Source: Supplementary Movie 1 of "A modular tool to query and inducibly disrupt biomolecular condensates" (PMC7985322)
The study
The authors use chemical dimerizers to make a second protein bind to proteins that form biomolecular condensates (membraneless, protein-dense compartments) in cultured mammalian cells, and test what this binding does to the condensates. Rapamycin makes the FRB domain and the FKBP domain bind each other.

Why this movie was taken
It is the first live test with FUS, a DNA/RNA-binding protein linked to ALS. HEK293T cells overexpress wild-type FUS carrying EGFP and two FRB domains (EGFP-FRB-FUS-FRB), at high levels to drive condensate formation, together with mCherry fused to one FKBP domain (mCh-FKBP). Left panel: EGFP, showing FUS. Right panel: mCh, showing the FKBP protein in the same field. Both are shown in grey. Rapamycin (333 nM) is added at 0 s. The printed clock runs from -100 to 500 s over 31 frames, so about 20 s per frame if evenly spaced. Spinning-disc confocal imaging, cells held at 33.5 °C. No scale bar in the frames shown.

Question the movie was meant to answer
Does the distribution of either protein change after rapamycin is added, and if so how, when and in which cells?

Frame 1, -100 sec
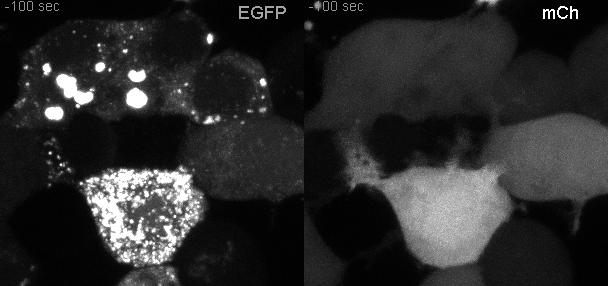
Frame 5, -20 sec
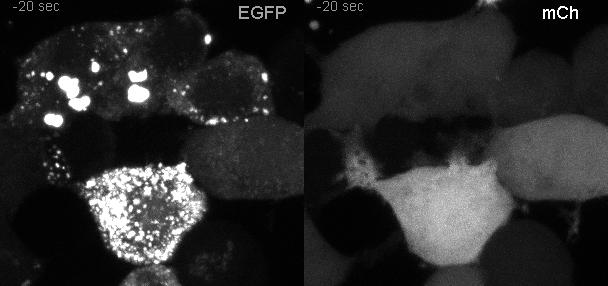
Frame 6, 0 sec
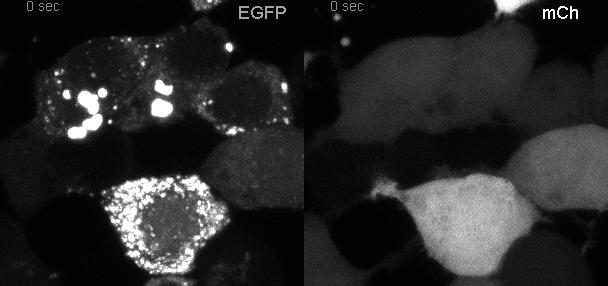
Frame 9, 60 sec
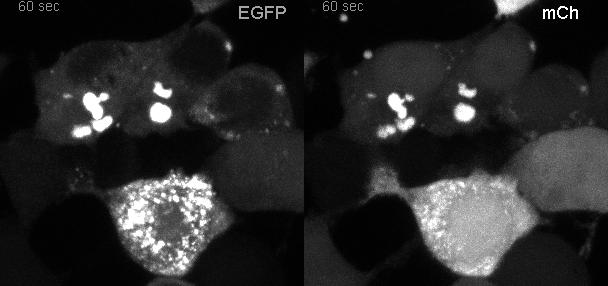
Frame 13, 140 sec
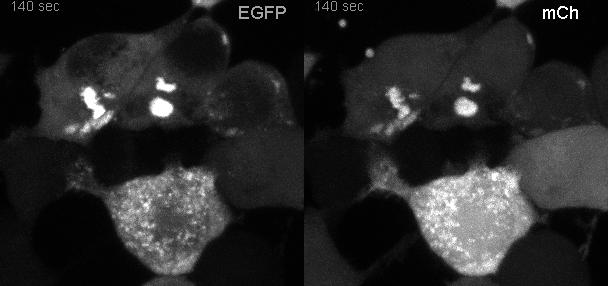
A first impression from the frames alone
The mostly diffuse cell appears to hold more dilute FUS than cells with giant condensates. Before rapamycin, the nearly smooth cell to the right looks brighter in diffuse FUS than the cytoplasm surrounding the huge bodies of the upper cells (seen in frames). Simple one-component phase separation predicts that the dilute pool stays near one saturation level in every condensed cell, and that a mostly diffuse cell sits at or below it (established knowledge). The threshold may therefore differ between cells, for example with RNA, chaperones, import receptor or FUS modification, or the right cell may be above threshold but slow to nucleate (inference). In this small sample the cells rich in mCh-FKBP have diffuse or finely divided FUS, while the cells with large bodies are poor in it, so unbound partner, expression history or cell state could also be involved.

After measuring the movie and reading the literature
Background FUS level differs from cell to cell
Before the drug, one cell without large FUS droplets looks brighter between its specks than three neighbours that have droplets, but it already holds fine specks, red-channel leakage could explain much of its cytoplasmic difference, and the most condensed cell has an even brighter background, so diffuse versus condensed is not the right contrast.

What could not be tested comes first. There are no single-colour controls, raw stacks or absolute concentrations, so red leakage and optical plane remain open, and the key cell is one cell cut by the frame edge.

In a one-component picture every condensed cell should share one dilute FUS level. The first reader thought a mostly smooth right-hand cell exceeded it. On the display that is so: before the drug its cytoplasm reads 42.8 above background, more than 3 of 3 upper cells (29.4, 34.5, 36.1). Its smooth zone, probably nucleus, also exceeds 3 of 3 upper nuclei at every leakage correction tried.

Three results narrow this. First, leakage: the right cell has two to three times the mCherry, and low-FUS structures give EGFP-on-mCherry slopes of 0.10-0.16. At 0.10 the cytoplasm ties with the small cell; at 0.13 it exceeds 2 of 3 cells, at 0.20 only 1 of 3. Second, the cell is not smooth: specks number 13-20 per frame through 40 s, 6 at 60 s, 0-4 later. The support for this is the fall after rapamycin. The mCherry control is weaker than I first stated, with 2-7 counts in the granular zone on a noise-scaled detector against 14-20 for EGFP, and speck texture is not persistent between frames. Third, the most condensed cell has a still brighter nuclear zone, 72 raw and 37 at the harshest correction. Haze there is not bounded: one fit gave 12 units, another was unusable.

Movie 2, with a non-fluorescent partner, shows unequal nuclear zones again: 31 in a large-body cell, 63 and 78 in 2 of 2 finely speckled cells, in the same order in 9 of 9 frames sampled. Haze could account for part of the 78.

The best reading, at 0.55, is that background FUS differs between cells and does not simply follow diffuse against condensed. Expression, binding partners and fine clusters are plausible but untested, as are RNA, import receptor and threshold shifts.

The source paper plots per-cell dense/dilute ratios (Fig. 1f, Supp. Fig. 1d) and shows both cell forms in Supp. Figs 1a and 2b, without comparing absolute dilute levels. The nearest paper opened, PMC12642399, already shows FUS clusters in diffuse-looking HEK293T cells that scale with expression; PMC8289413 explains why dilute levels need not be clamped. What remains new is a very small example. Interest is low; raw 3D stacks with single-colour controls across many cells would decide it.

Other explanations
(a) mCherry leakage into the EGFP panel. For: right cell has 2-3 times the mCh; slopes 0.10-0.16 in low-FUS structures; at 0.20 the cytoplasm exceeds only 1 of 3 cells. Against: smooth-zone excess survives in 3 of 3; EGFP specks fall after the drug when mCh specks do not; Movie 2 order without fluorescent mCherry. Not proven, since slopes may include real FUS. 0.25 as main cause of the cytoplasmic difference.
(b) Optical plane, thickness or haze. For: single plane; haze not bounded in two zones. Against: glare from one spot reaches background in about 12-16 px and haze from bodies should raise the upper cells; modelled haze in right and upper zones is 0.1-1.3 units; right level holds across the frame-6 shift. 0.12.
(c) Cell-specific threshold from RNA, chaperones, import receptor or modification: not testable here. 0.05 as a distinct cause.
(d) Above threshold but slow to nucleate: specks are present already, which argues against it for small clusters only. 0.02.
(e) Unbound mCh-FKBP keeps FUS diffuse: the cell with most mCh is the most condensed (1 of 1 against). 0.01.

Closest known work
Nearest: PMC12642399 (opened by keyword). GFP-FUS-NES in HEK293T is diffuse at low expression yet holds clusters revealed by a reporter; clusters and condensates grow with expression. Same protein and cell type. Differs: export signal added, population readout, and no dilute-level comparison with large-body cells in the passages read.
PMC8289413 (opened by keyword): modelling in which the dilute level is not clamped in heterotypic systems, citing Riback et al. 2020, which I did not open. Same principle, not FUS.
PMC11116469 (opened by keyword): FET protein clusters below saturation, mainly purified protein.
PMC7985322 (source): spread of dense/dilute ratio.
Left as new: only this small example, a finely speckled cell with a higher display-level background than large-body neighbours.

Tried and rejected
Rim widths 0, 3, 6 px. Leakage slopes 0 to 0.20. Whole-field lower envelope: only an upper bound. Bright mCh blob as leakage standard: rejected, its EGFP fell from 92 to 60 while mCh stayed near 240. Haze model from light outside cells: degenerate for the bottom nucleus on the mean image, so not used as a bound. mCh as speck control: weak on the noise-scaled detector; the higher-threshold output was cut off and is not used beyond what printed. Texture persistence: does not support specks. Post-drug level as a measure of total FUS: rejected, right-cell EGFP fell from 43 to 33 and energy transfer to mCherry may contribute. First Movie 2 reading used frame 1 only; now drift-corrected. Movie 3 not opened (CRY2olig).

